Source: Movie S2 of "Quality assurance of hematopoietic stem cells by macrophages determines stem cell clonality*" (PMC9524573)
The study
The authors film live zebrafish embryos to look at how macrophages and newly formed blood stem and progenitor cells (HSPCs) behave in the caudal hematopoietic tissue (CHT), a vascular plexus in the tail where HSPCs lodge after leaving the dorsal aorta.

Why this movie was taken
It is part of the basic description of the two cell types in the CHT, at 72 hours post-fertilization, in embryos carrying two transgenes; no treatment is mentioned. mpeg1:EGFP labels macrophages (shown green). runx1+23:mCherry labels HSPCs (apparently the magenta channel); this mCherry carries a nuclear localization signal, so the signal is expected mainly in the nucleus. One image panel is seen in the first and last frames. Arrows, a dashed circle and text were added by the authors to point out chosen cells. The frame interval, total duration and scale are not stated. The first and last frames look different, and it is unsure whether the movie is one continuous recording of one field.

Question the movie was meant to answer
How do macrophages and HSPCs behave towards each other in the CHT, and what happens to individual HSPCs over time?

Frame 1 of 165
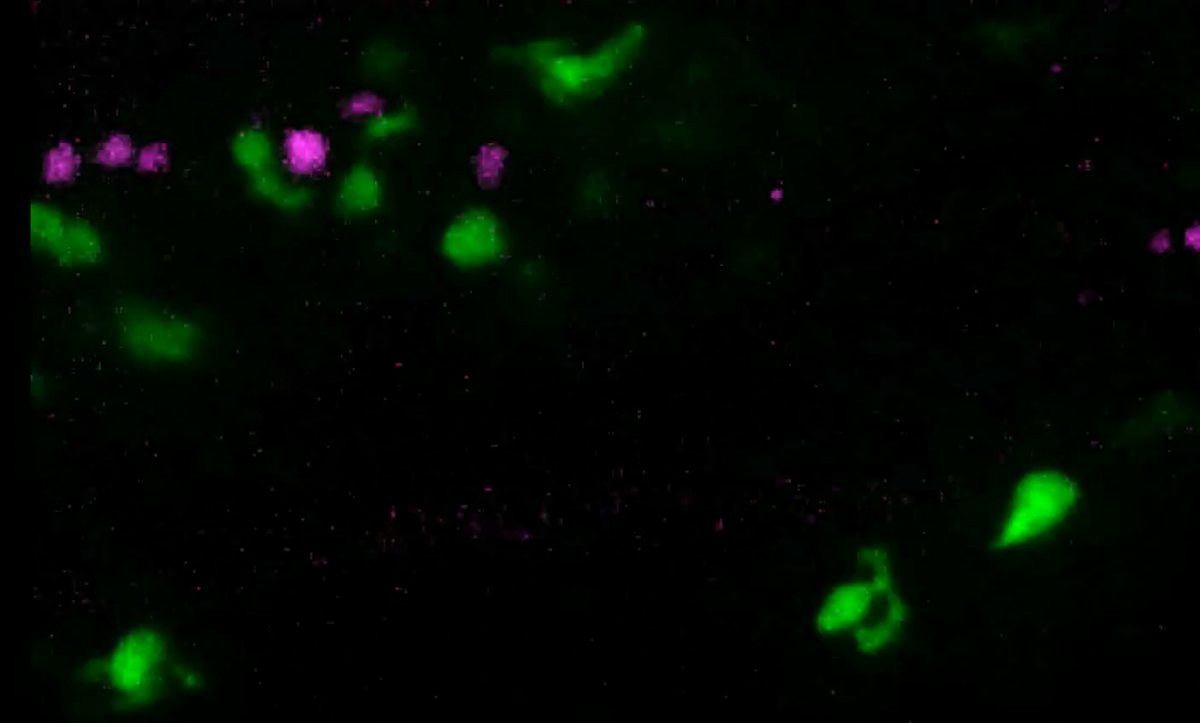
The caudal hematopoietic tissue is a temporary blood-forming niche in the tail, where HSPCs born in the dorsal aorta leave the circulation, lodge among venous endothelial and stromal cells, and divide before later moving to thymus and kidney. Macrophages patrol the same plexus, crawling on actin-driven protrusions and engulfing dying cells and debris; other work in zebrafish also implicates them in HSPC homing. The movie asks whether they merely pass HSPCs or engage particular ones, and with what consequence.

At this moment both populations are in place but unevenly mixed. Several HSPCs, seen as compact nuclear runx1+23:mCherry signals, sit in a loose row, probably along a vessel, with mpeg1:EGFP macrophages packed among them. One curved macrophage lies against the brightest HSPC, close enough for contact, though a single projected or optical view cannot prove that membranes touch. Macrophages far from any labelled HSPC are equally active in form: one is teardrop-shaped, as in a polarized migrating cell, and another extends a looped process, as if probing or enclosing something unlabelled. No macrophage clearly contains mCherry. The few tiny mCherry specks could be cell fragments, nuclei partly out of focus or background, so uptake cannot be judged yet.

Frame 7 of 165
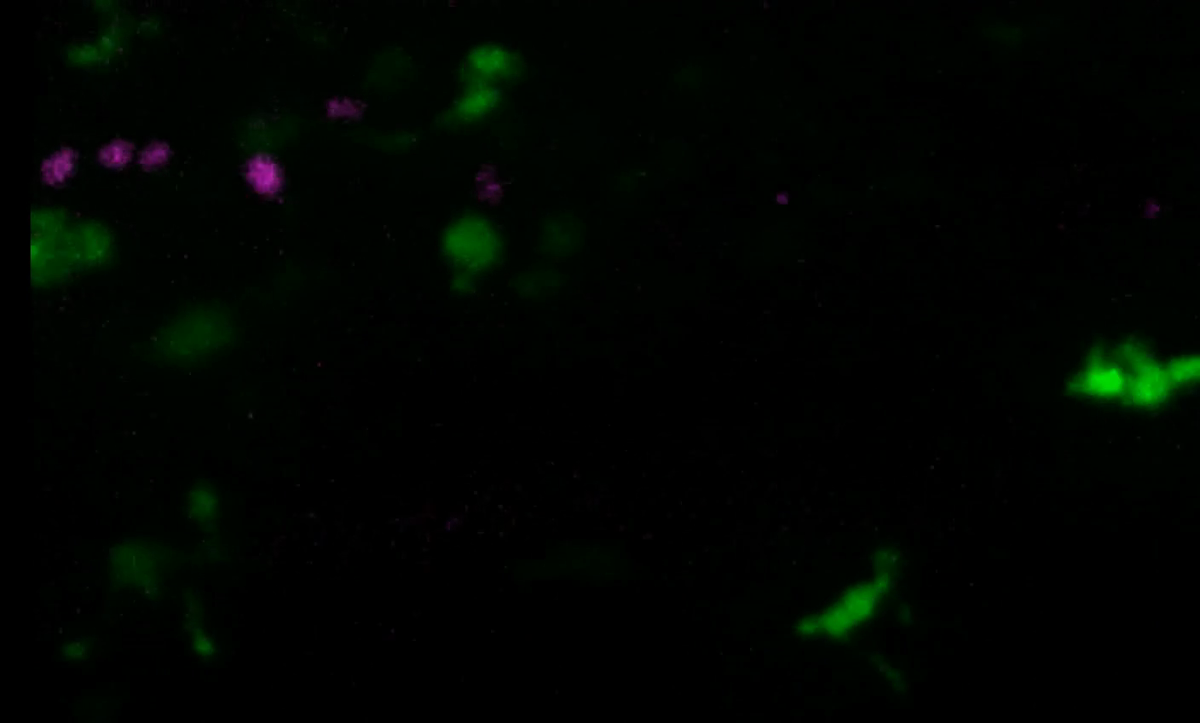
The macrophages are patrolling while most HSPCs stay lodged, so contact between them looks brief for now. The curved macrophage beside the brightest HSPC shrinks from view within a couple of frames, and that HSPC remains bright and whole: a touch-and-leave encounter, if they touched at all, with no sign of uptake. The HSPC then shifts by about one nuclear width at the end of the interval, while the three HSPCs beside it hold still, so it moved itself or was pushed, probably by flow or by an unlabelled neighbour, rather than drifting with the tissue.

Away from the HSPCs, the teardrop macrophage advances pointed end first and then vanishes, probably crawling out of the imaged depth; another, branched macrophage later enters nearby. The looped macrophage retracts its processes, rounds up and re-extends, as expected from actin-driven probing. By contrast, a rounded macrophage next to a dimmer HSPC barely moves, so not all are patrolling. Both labels look dimmer overall, which need not mean lower expression.

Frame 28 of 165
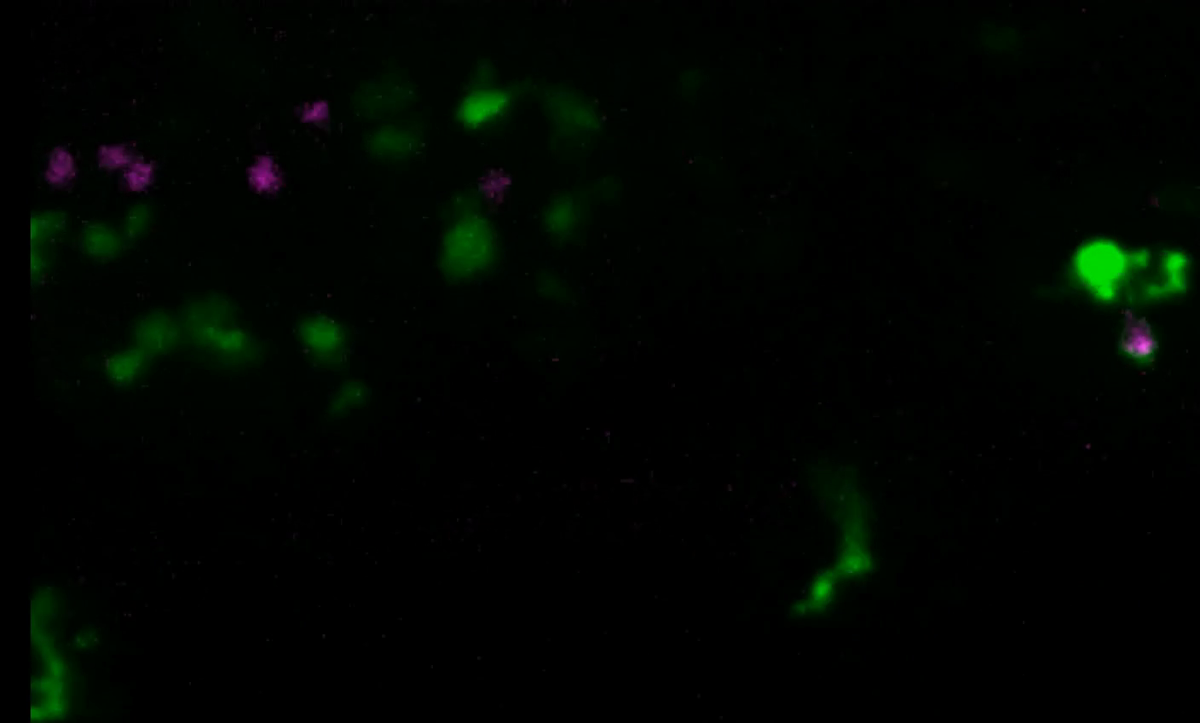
One macrophage has now taken hold of an HSPC and keeps it, unlike the brief encounter seen earlier. The HSPC appears against the bright macrophage at the edge of the field, perhaps carried in from outside it. mpeg1:EGFP cytoplasm cups the mCherry nucleus while the macrophage body stretches into a hook, rounds up and re-extends. The HSPC is drawn a short way inward and then stays put, with an EGFP rim still around part of it even where the link to the body is no longer visible. This fits a phagocytic cup on an actin-driven process, although close wrapping without engulfment could look similar.

The authors call this cell "doomed", but its nucleus is still compact and whole, so death is not yet shown. The sequence appears to be replayed, so this is one encounter, not two.

Elsewhere, HSPCs stay intact and shift only slightly, and the rounded macrophage remains beside its dim HSPC without visible uptake, so proximity alone does not commit an HSPC to this fate.

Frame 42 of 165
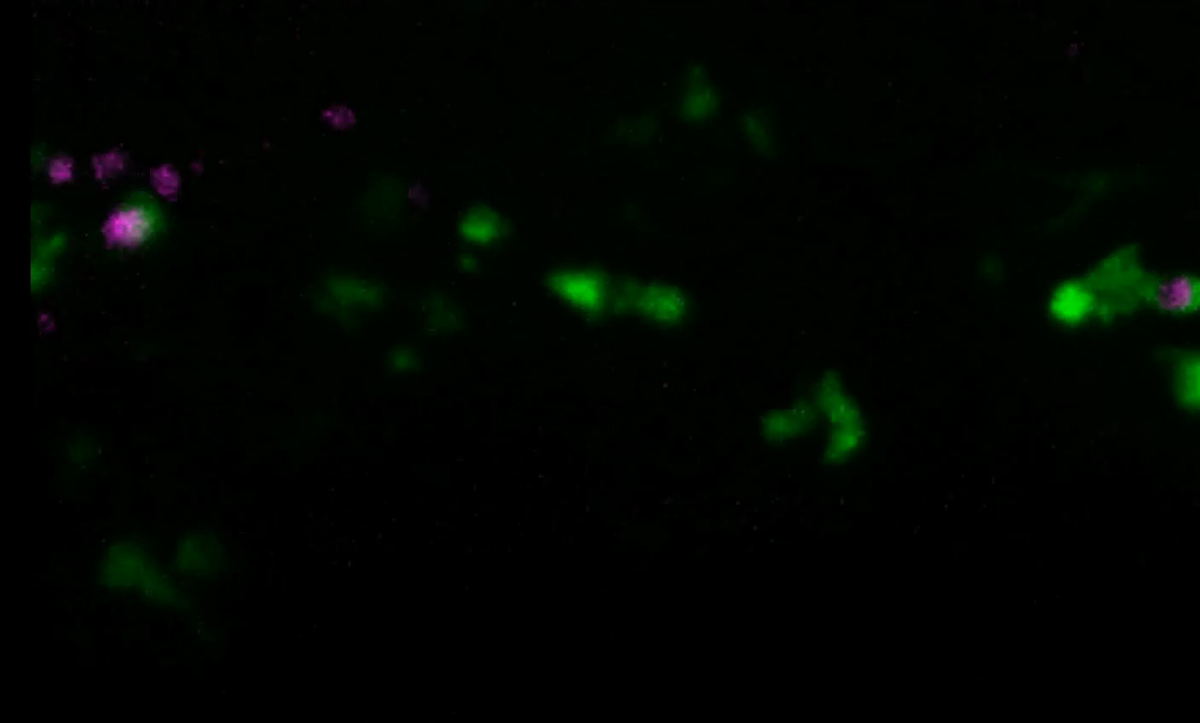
The macrophage keeps its hold on the "doomed" HSPC and now seems to take it in, at least for a time. For three successive frames the nucleus lies wholly inside the EGFP outline of the macrophage body, as an engulfed cell would. It then sits in an EGFP cup to one side of the body and finally to the other, and cell and cup always move together, which favours attachment or a phagosome over chance overlap. One projected view cannot tell a nucleus inside the body from one lying over it. The mCherry nucleus stays one compact body and by the end keeps about four fifths of the signal it had when caught, so breakdown is not shown.

Near the row of lodged HSPCs, a second macrophage settles, and the bright HSPC leaves its place, moves across to it and comes to lie against it with overlapping signals. This could be the start of another engagement or just a touch.

The rounded macrophage, by contrast, leaves its HSPC, which stays whole and then fades from view, probably by moving out of the imaged depth. Long proximity there ended without visible uptake.

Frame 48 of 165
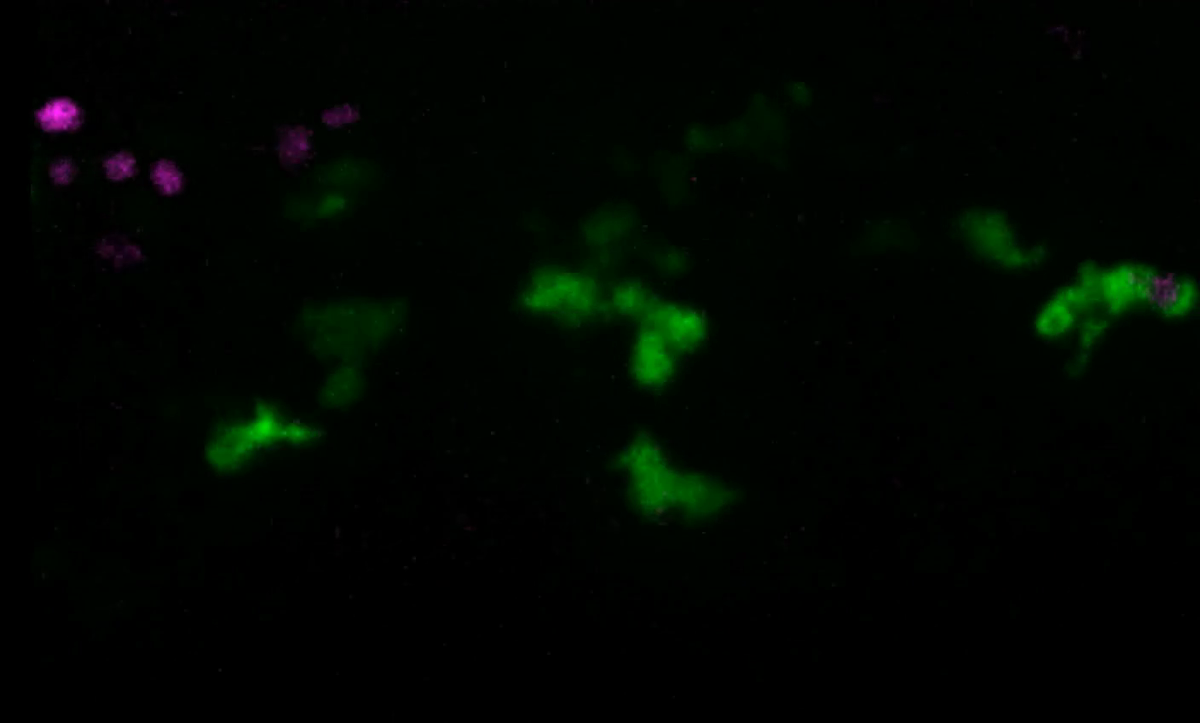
The macrophage still holds the "doomed" HSPC and now surrounds most of it, and the nuclear signal drops suddenly. Its body stretches into an arch with dark, vacuole-like hollows, while EGFP lies on both sides of the mCherry nucleus. Between two successive frames the nucleus loses nearly half its mCherry and turns patchy while staying in place. This is what a phagosome would look like when its cargo begins to be broken down or quenched; a shift in depth is possible, and no fragments are seen.

The second possible engagement ends as a touch: the macrophage slips away within a frame or two and its HSPC remains whole, only later fading. Another macrophage briefly overlaps the lodged row, again without visible loss, and a bright HSPC enters beside it.

Other macrophages are fast-moving. One apparently passes close to the gripping cell and crosses toward the middle of the field, repeatedly reshaping, while another joins a central macrophage cluster containing no labelled HSPC. Holding on is therefore not the usual response; a signal on this HSPC probably triggers it, although the gripping macrophage could itself be different.

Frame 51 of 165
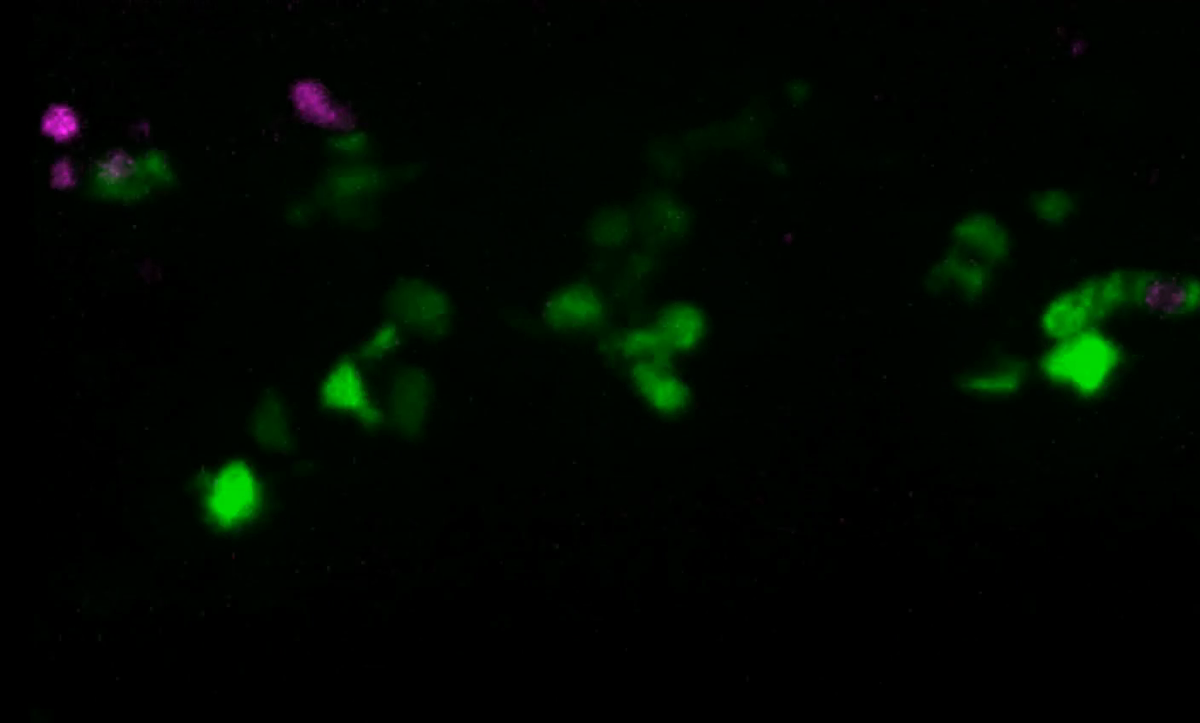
The gripping macrophage keeps its target while its own body is remodelled. It stretches into an arm with the "doomed" HSPC near the far end, EGFP on both sides of the nucleus, which is faint but still one body. Engulfment remains likely, but digestion is not shown. A second, very bright macrophage arrives within about one frame and lies against the first without reaching the HSPC, perhaps recruited by the same signal or merely passing.

Among the lodged HSPCs, a macrophage enters and stays over one nucleus for two frames. That nucleus dims but persists, while its neighbour disappears just as the macrophage arrives. With no mCherry fragments clearly inside the macrophage, displacement or loss of focus explains this as well as uptake.

Nearby, two HSPCs that were separate come together until their nuclear signals merge, so this is contact or overlap rather than division. The fast macrophage apparently crosses several cell lengths and rounds up, typical of switching between crawling and pausing.

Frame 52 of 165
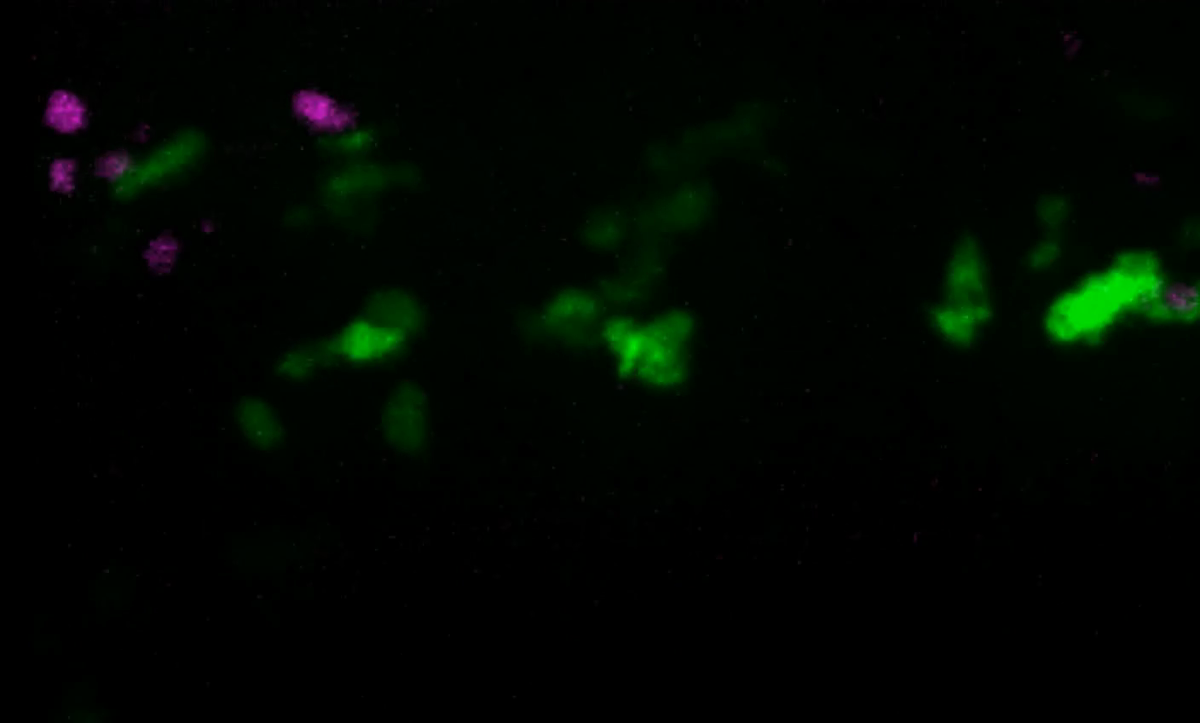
The very bright macrophage now presses along the gripping macrophage instead of just touching its end. It has stretched from a compact body into a thick arm, and the two EGFP signals merge so that neither cell border can be followed. The arm ends close to the "doomed" HSPC, whose nucleus is dim and patchy but still one body, with EGFP beside and beneath it. The second macrophage may be drawn to the same target, but overlap in depth would look alike, and neither transfer nor digestion of the HSPC is visible.

Among the lodged HSPCs, the macrophage that covered one nucleus elongates and slides mostly off it, leaving that nucleus whole. This weakens the case for uptake of that cell and fits brief surface probing. A further HSPC nucleus becomes clear nearby, probably by entering the focal depth, since a faint trace was already there. The two merged HSPCs stay together. The bright rounded macrophage far from any HSPC disappears within one frame, probably by crawling away.

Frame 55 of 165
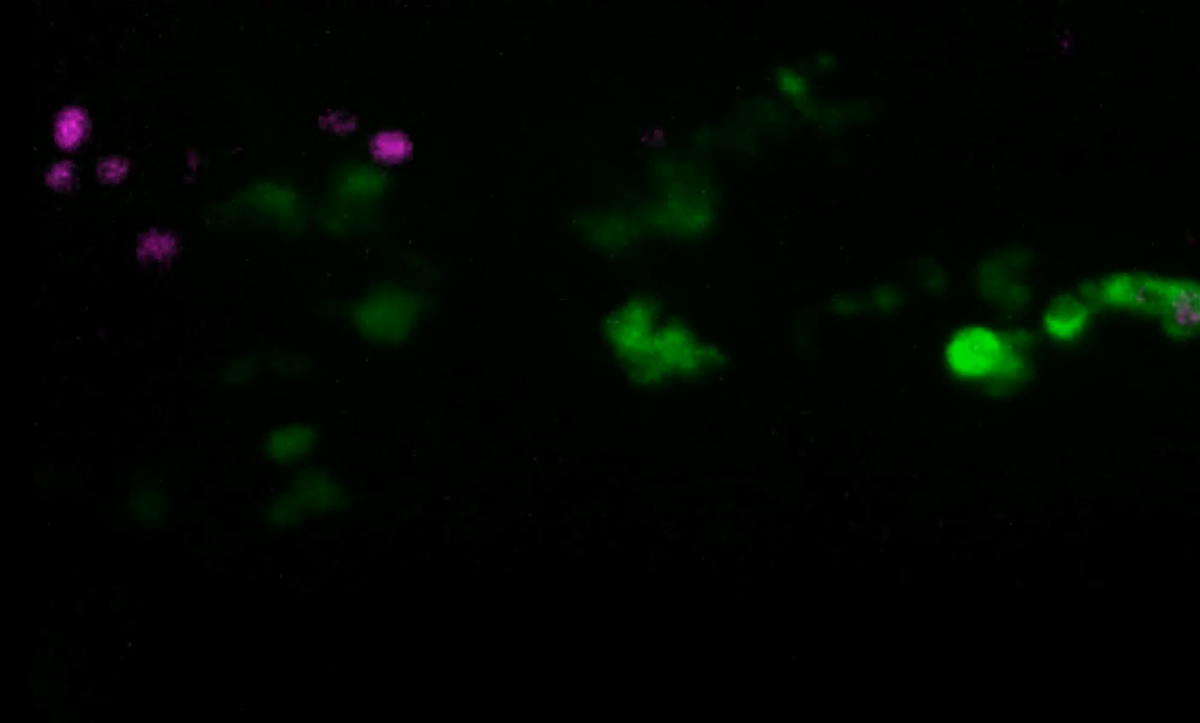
The gripping macrophage keeps the "doomed" HSPC while its very bright neighbour rounds up and parts from it. Their joined EGFP mass first splits into a small rounded lobe and a body pressed against the HSPC, then stretches into a long arm with a bright, spiky end. That end finally becomes a separate round cell, so a visit by a second macrophage is likelier than fusion, although the merged borders leave identities uncertain. The HSPC nucleus, with EGFP around much of it, now looks broken into patches. A small mCherry piece, roughly a seventh of the nucleus in area, lies apart from it inside the arm in the last two frames and is brighter than any such signal in macrophages without cargo. This is the first sign of a fragment inside the macrophage, as expected if phagosomes are breaking up the cell.

Among the lodged HSPCs, the probing macrophage moves away and its target remains whole, further supporting inspection without uptake. The two merged HSPCs separate again into one bright and one dim nucleus, confirming a transient contact or overlap.

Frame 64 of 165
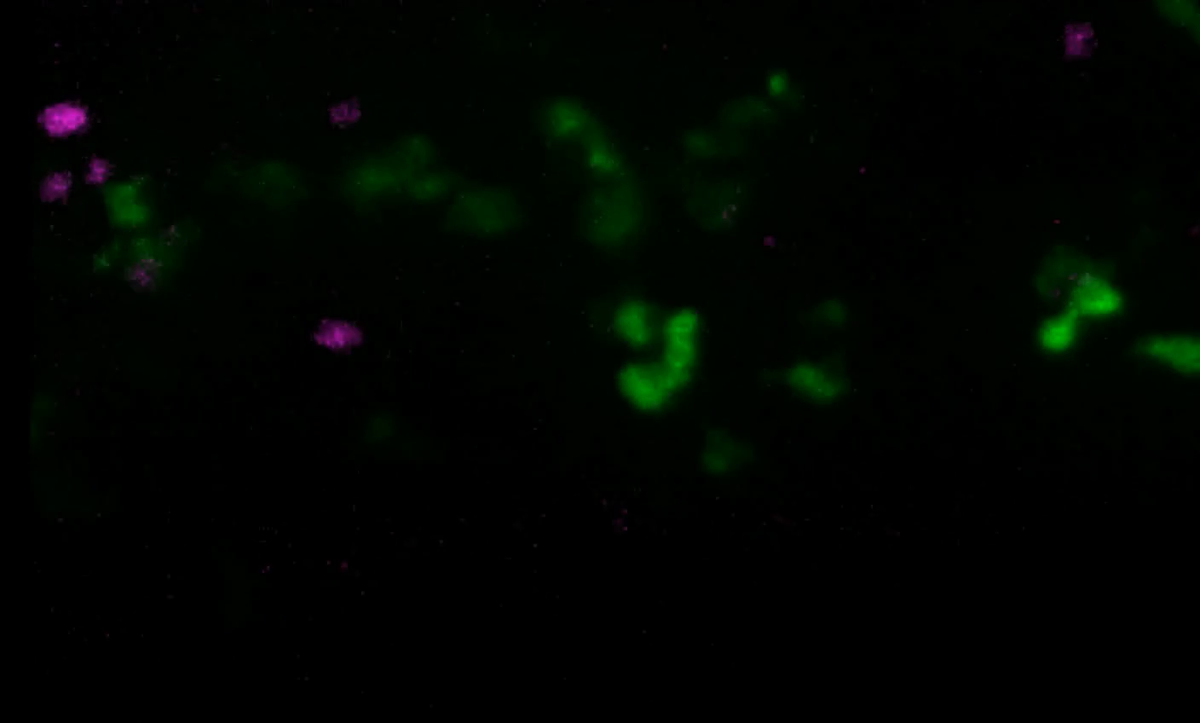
The gripping macrophage has very probably taken in the "doomed" HSPC. EGFP closes around the patchy nucleus as a ring at the field edge; then the long arm shortens and the dim remnant is carried inward, ending in the middle of the compact macrophage with EGFP all around it. By then it holds about a quarter of the mCherry it had when caught. It then drops out of view for about three frames while dark, vacuole-like hollows open in the body, and faint specks return over one lobe at the end. Because the remnant travelled into the field with the macrophage, loss over the field edge cannot explain its fading; breakdown in a phagosome fits, with changes of depth adding to it.

The very bright neighbour leaves meanwhile, apparently crawling quickly to below the central cluster before disappearing, so it was a visitor.

Among the lodged HSPCs, one nucleus becomes irregular and elongated, perhaps with a second nucleus joining it, then shrinks to small dim patches. Macrophages become clear there only as it fades, and EGFP finally overlaps the remnants. This may be a second uptake, possibly of a cell already failing, though focus could mimic it. Nearby HSPCs stay whole, again suggesting selectivity. The bright HSPC farther along dims and vanishes without clear macrophage engulfment, and another later appears in previously empty space.

